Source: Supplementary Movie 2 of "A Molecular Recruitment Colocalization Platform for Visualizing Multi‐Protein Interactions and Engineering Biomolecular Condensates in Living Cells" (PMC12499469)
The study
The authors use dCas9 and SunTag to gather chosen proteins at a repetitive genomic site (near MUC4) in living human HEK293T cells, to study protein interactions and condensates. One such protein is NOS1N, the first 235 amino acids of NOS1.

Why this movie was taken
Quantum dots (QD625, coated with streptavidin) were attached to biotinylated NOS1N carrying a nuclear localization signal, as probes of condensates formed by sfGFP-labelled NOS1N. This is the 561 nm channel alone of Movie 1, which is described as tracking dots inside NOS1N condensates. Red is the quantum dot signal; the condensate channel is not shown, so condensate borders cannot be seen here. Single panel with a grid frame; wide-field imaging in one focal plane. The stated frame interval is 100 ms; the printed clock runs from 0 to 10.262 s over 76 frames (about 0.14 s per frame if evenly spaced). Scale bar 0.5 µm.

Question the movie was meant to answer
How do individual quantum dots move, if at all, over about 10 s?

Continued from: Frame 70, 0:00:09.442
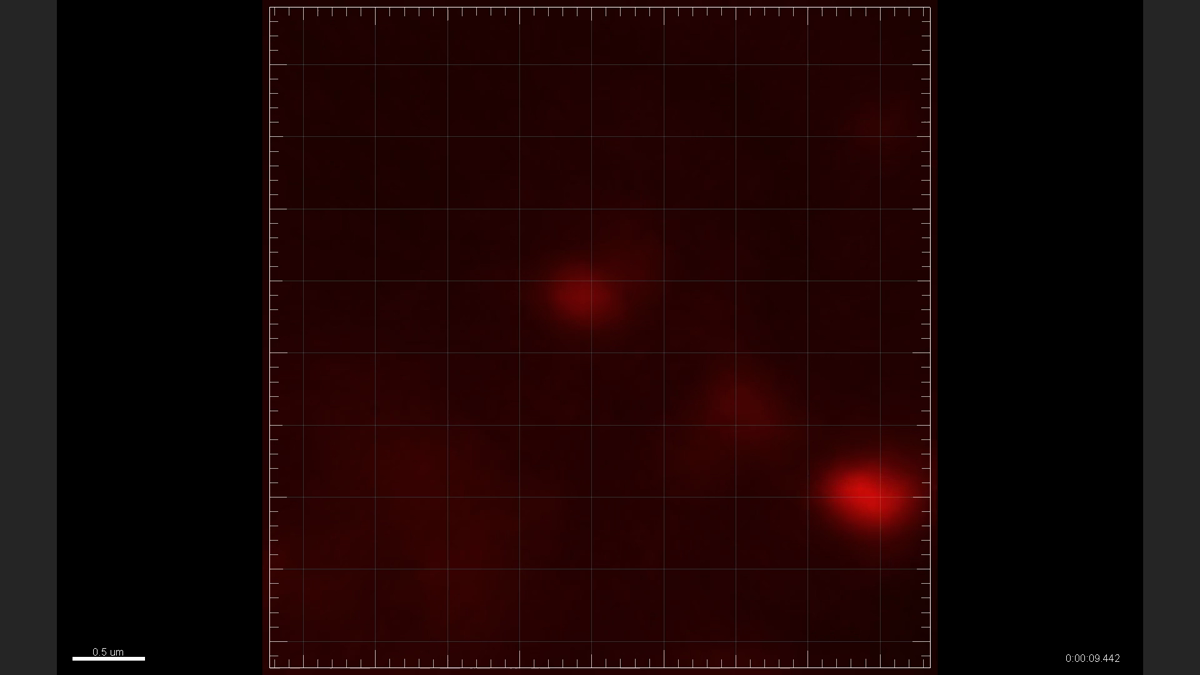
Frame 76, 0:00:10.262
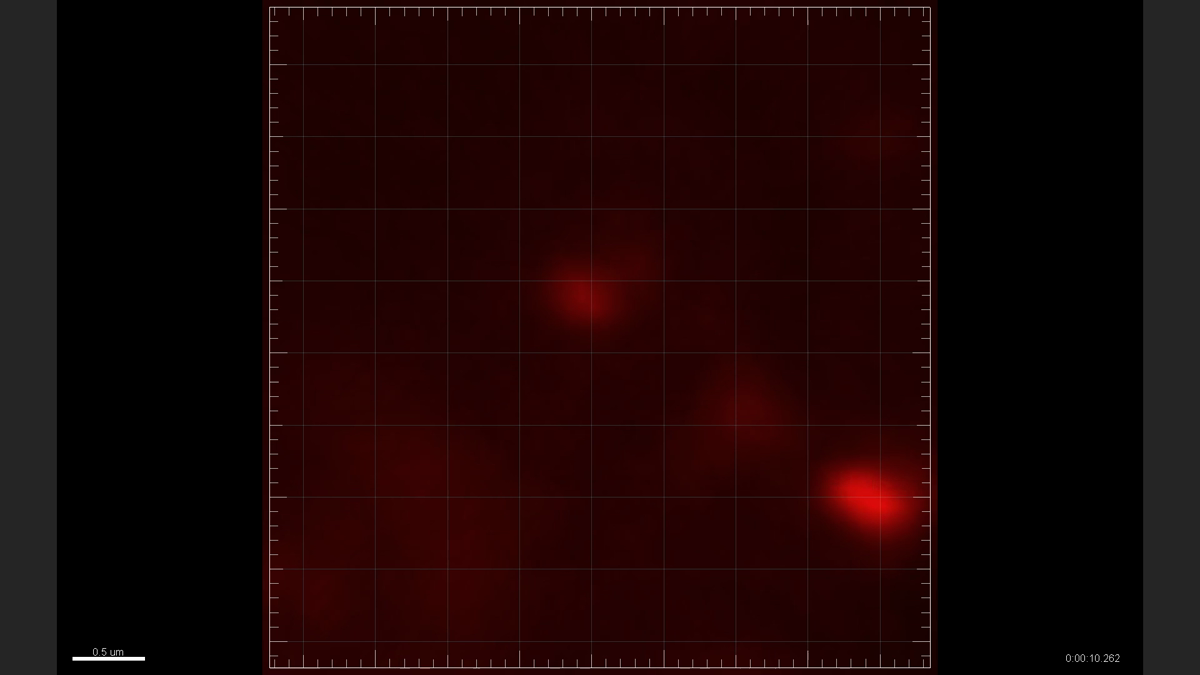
Three of the four quantum dot sources finish the movie still held at their starting sites. The two brightest remain about 2.4 µm apart, and the small shifts over this last 0.8 s are mostly shared, as expected if the sample or stage moves as a whole. So over about 10 s they jitter by at most a few tens of nanometres relative to each other, with a rough diffusion ceiling still near a few 10⁻⁵ µm²/s.

The strongest source stays dim until about 10 s, then regains its brightness and narrow, tilted shape, so its earlier dimming was not bleaching or dots separating; a small tilt or depth change, or blinking within a cluster, probably explains it.

The faint fourth source near the edge is still present and still moving. Over the whole movie it changes position by a median of about 70 nm per frame and stays within about 0.3 µm. Its spread stops growing after roughly 1 s, the sign of confined rather than free motion.

The probes are therefore not all immobile. The dot overlapping the condensate is firmly held, but so is the brightest one outside, so immobility alone does not report the condensate. Separating NOS1N contacts from crosslinking or sticking needs an unconjugated-dot control.

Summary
NOS1N (NOS1 residues 1-235) gathers into condensates in HEK293T cells, probably through many weak, reversible contacts. Streptavidin quantum dots carrying biotinylated NOS1N could bind several partners at once, so their motion should report how firmly their surroundings hold them.

From 0 to 10.262 s, three sources stayed at their sites: a bright elongated one, a weaker one about 2.4 µm away, and a faint, probably defocused one between them. A fourth, fainter source near the edge of the field kept moving within about 0.3 µm. The companion two-channel recording of the same field shows one condensate about 1.5 µm across: the weaker source overlaps it, the one between lies at its dim margin, and the brightest and the moving one lie outside. By 7.523 s the two brightest had shifted together by roughly 60 nm, and by 10.262 s they had partly returned, as expected if the sample or stage moved. The spacing between them varied by only about 10 nm (standard deviation). The brightest source dimmed and broadened from about 8.9 to 10 s, then recovered. I saw no escape, fusion or lasting bleaching.

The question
The dots do not all behave alike. Three sources jitter in place, without directed transport or detectable diffusion. The frames at 0, 3.968, 7.523 and 10.262 s show unchanged sites and spacing, and the kymograph shows the brightest source as one continuous, nearly level band. Treated as diffusion, this gives a rough ceiling of a few 10⁻⁵ µm²/s, based on one pair and limited by localization error. The fourth moves a median of about 70 nm per frame, initially near 10⁻² µm²/s, but its spread levels off within about 1 s, so it is mobile but confined.

The movie answers the question partly. The sources may be clusters rather than individual dots, and fast dots would blur or leave focus. The dot overlapping the condensate is held to within about 10 nm of a fixed place in it, but the bright one outside is equally still, so the condensate cannot be credited with the hold from this movie.

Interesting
First, loose and firm holds coexist outside the condensate. The loose dot's motion is similar in scale to that of CRISPR-labelled loci in U2OS cells (about 4 × 10⁻³ µm²/s, confined; PMC5424063), so it could be tethered to chromatin or caged, or ride in a small vesicle. The bright still source could be a crosslinked or vesicle-trapped cluster; dots left to enter CHO cells from the medium form bright, immobile spots in endosomes (PMC5940692). I am confident of the difference in mobility, but not of its causes. Unconjugated dots, a nuclear marker and an endosome marker would help.

Second, the dot overlapping the condensate moves less than such loci do. It may sit in an arrested, gel-like interior, or be stuck above or below the condensate. Confidence is low. Condensate FRAP, z-stacks and many more tracked dots would help.

Third, the brightest source stays elongated, with only a temporary loss of tilt, and never goes dark. Several dots may be locked together by multivalent biotin-streptavidin binding. My confidence is low to moderate, because the weaker source is also stretched, less strongly, along nearly the same axis, so optical distortion may contribute. Monovalent dots, blinking analysis or super-resolution could test this.

